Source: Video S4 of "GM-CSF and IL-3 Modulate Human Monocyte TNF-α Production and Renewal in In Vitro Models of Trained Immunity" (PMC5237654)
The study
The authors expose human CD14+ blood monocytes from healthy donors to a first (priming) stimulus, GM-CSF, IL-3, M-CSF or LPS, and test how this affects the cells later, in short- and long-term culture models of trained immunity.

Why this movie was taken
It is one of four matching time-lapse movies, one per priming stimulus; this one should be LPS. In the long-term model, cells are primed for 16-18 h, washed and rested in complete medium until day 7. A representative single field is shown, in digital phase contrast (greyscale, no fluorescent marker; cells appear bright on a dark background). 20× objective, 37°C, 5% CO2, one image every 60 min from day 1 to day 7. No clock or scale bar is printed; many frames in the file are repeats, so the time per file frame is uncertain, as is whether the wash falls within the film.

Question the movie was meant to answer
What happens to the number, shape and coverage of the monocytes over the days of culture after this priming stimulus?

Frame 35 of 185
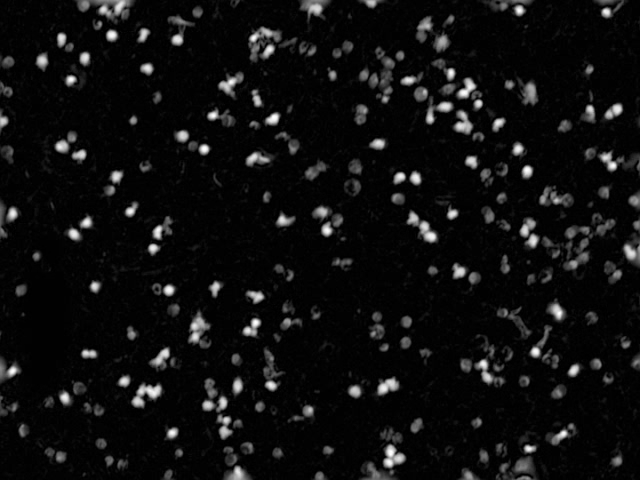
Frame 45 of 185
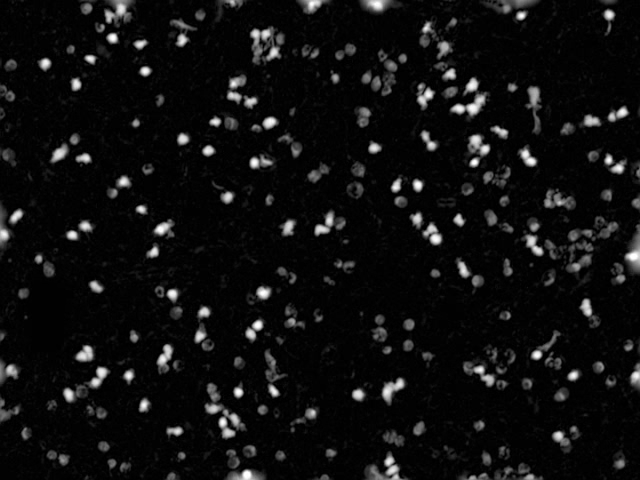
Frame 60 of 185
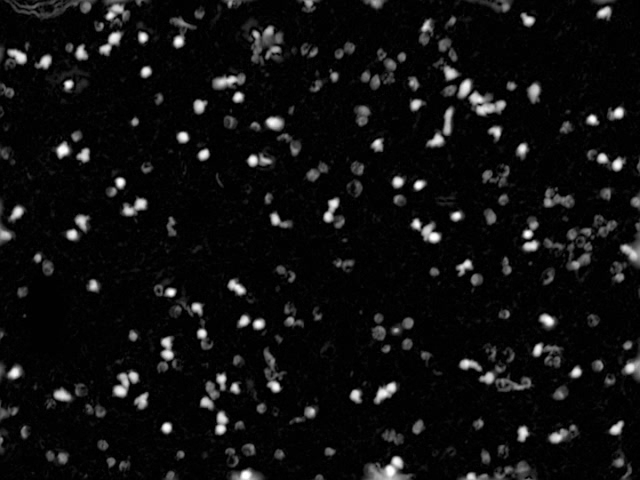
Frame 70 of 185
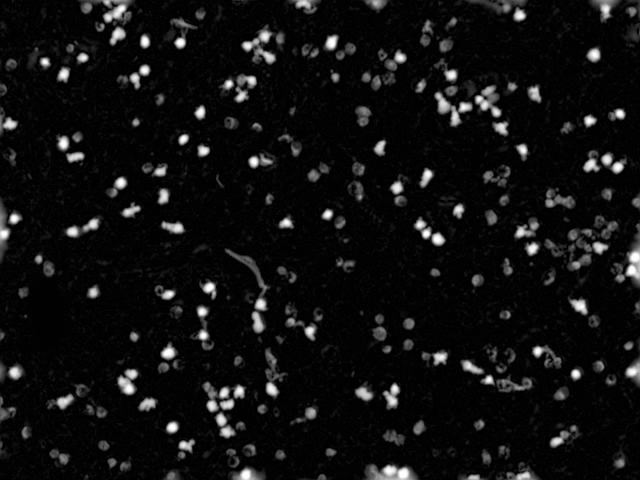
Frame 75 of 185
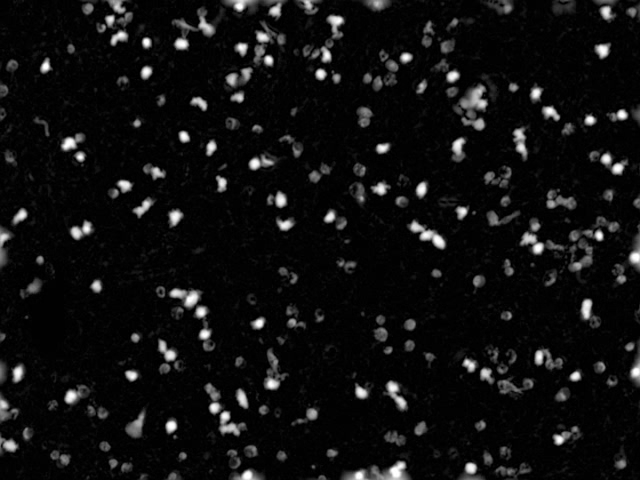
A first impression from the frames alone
Dead-looking bodies stay attached for days among live monocytes that touch them and move on. Frames: by my counts, 66 of 89 dim bodies established by frame 35 are still at their sites at frame 176, although crawling cells contact many of them. The matching movies lost nearly all such bodies. Established: monocyte-derived macrophages normally engulf apoptotic cells, and uptake capacity rises with differentiation. Inference: after this priming the live cells are poor at clearance, or the bodies lack eat-me signals, for example lysed ghosts. The bodies might also not be dead monocytes at all, since ring or disc forms could be contaminating red cells or quiescent lymphocytes. That last possibility would change the meaning of the persistence.

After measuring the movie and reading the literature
Dead-looking cells stay put after LPS priming
In one film of human monocytes first exposed to bacterial LPS, 83 of 90 dead-looking bodies were never seen to leave their sites although live cells reached about half of them, whereas in the matching M-CSF film 15 of 19 such bodies disappeared.

What cannot be tested here comes first: no stain shows that the dim bodies are dead, no marker says what cell they were, and no experiment separates poor eaters from poor targets. There is one field per treatment.

What is seen is firm. The LPS film holds bright moving cells and dim immobile bodies, 98 dim to 107 bright at the start, against 21-31 dim in each sister film. I followed the established bodies from frame 35 after correcting drift and collapsing the file to 37 distinct images. At about frame 141, 74 of 89 were still dim at their sites, where displaced sites gave 3%. To the end, 83 of 90 sites were never emptied. Late on, many bodies brighten, so the end count rests on occupied sites.

In the M-CSF film 15 of 19 comparable bodies vanished. Live cells reached 13 of those and 9 losses followed; in LPS they reached 46 and 2 or 3 followed (p=3e-6 per contacted body). GM-CSF and IL-3 offer only four sites each. My eye check of 18 LPS contacts found two spurious and one missed late loss, so the LPS rate is somewhat underestimated but the contrast remains.

A new test qualifies the story. In M-CSF, loss is likelier just after contact (8 of 61 body-images) than otherwise (7 of 211, p=0.007), which fits removal by cells, but the effect weakens with a wider contact radius (p=0.06). Loss with no contact seen is also about ten times commoner than in LPS (5 of 1709). Either contacts were missed between images, or M-CSF bodies hold on less firmly.

The bodies' origin is only partly shown. About 6 of 20 apparent births are bright cells fading or swelling in place; many others are tracker re-detections, and most bodies predate the film.

My preferred inference, at about 45%, is that LPS-primed survivors are poor at removing dead siblings. They stay small while the other films' cells enlarge, and published work links differentiation to greater uptake and LPS to less MerTK and uptake. Against it, M-CSF cells clear bodies before full spreading, and a cell-line study found LPS increases uptake. Inedible ghosts, firmer attachment and corpse overload remain open.

The paper's text as read and Figures 5-7 treat cell number and coverage, with no account of dead bodies, which formed about a quarter of covered area in this film. Swapping labelled corpses between conditions would decide.

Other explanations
1. Target differs (about 25%): LPS bodies are old lysed ghosts without usable eat-me signals. For: swelling and fading look lytic; 98 dim at k0. Against: similar-looking discs and rings do disappear in M-CSF.
2. Attachment differs (about 12%): bodies are loosely held in M-CSF and firmly stuck in LPS. For: no-contact loss 7/211 vs 5/1709. Against: in M-CSF loss is about four times likelier after contact at 7 px, though this weakens at 14 px.
3. Corpse overload (about 10% as sole cause): about one corpse per live cell. For: absolute losses are closer, 6 vs 15 for roughly 100 bright blobs each. Against: early contacts already fail (2/40 vs 7/15); meals before filming are unseen.
4. Red cells or resting lymphocytes (about 5% for most, higher for a minority): dim bodies are smaller (9.0-9.3 vs 10.8-11.0 px), some discs or rings, most of unknown origin. Against: CD14+ purity above 95%, few in the other wells, and some fade from bright cells.
5. Tracking, plate marks or chance overlap (about 3%): null about 3%; galleries agree.

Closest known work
Nearest, opened: PMC6001567: human M-CSF macrophages given LPS for 24 h have less MerTK and take up fewer apoptotic Jurkat cells. Same direction. Different: mature cells, acute LPS, labelled targets. Left as new: days-long persistence after a short LPS pulse to fresh monocytes, with contacts followed in time, in one field.
Opened: PMC3123306: differentiation of human monocytes raises apoptotic-neutrophil uptake (8.3 to 32.4%, cited there). 
Opened: PMC3019512: in a cell-line assay LPS pretreatment INCREASED uptake of apoptotic and necrotic cells; contrary direction.
Abstract only: PMC10985058 (bacterial peptidoglycan impairs human macrophage efferocytosis); PMC5682879 (pyroptotic mouse macrophages stop moving and swell before lysis).
Searches on trained immunity with efferocytosis and uncleared monocyte corpses found no match.

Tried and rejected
First registration had an off-by-one error shown by its self-test; its losses are void. Phase correlation failed on crowded movies. The claim that all bodies born in view come from bright cells is withdrawn: of 20 automatic 'births', 7 followed a bright object and 13 an intermediate one, but the full gallery shows many are re-detections, and one arose at a site that was empty before a bright cell passed. The late fall in dim counts is mainly brightening, not clearance. 'Seen again after cover' (21 of 56) dropped because brightened bodies count as covered. First plate-mark control caught live cells; redone.

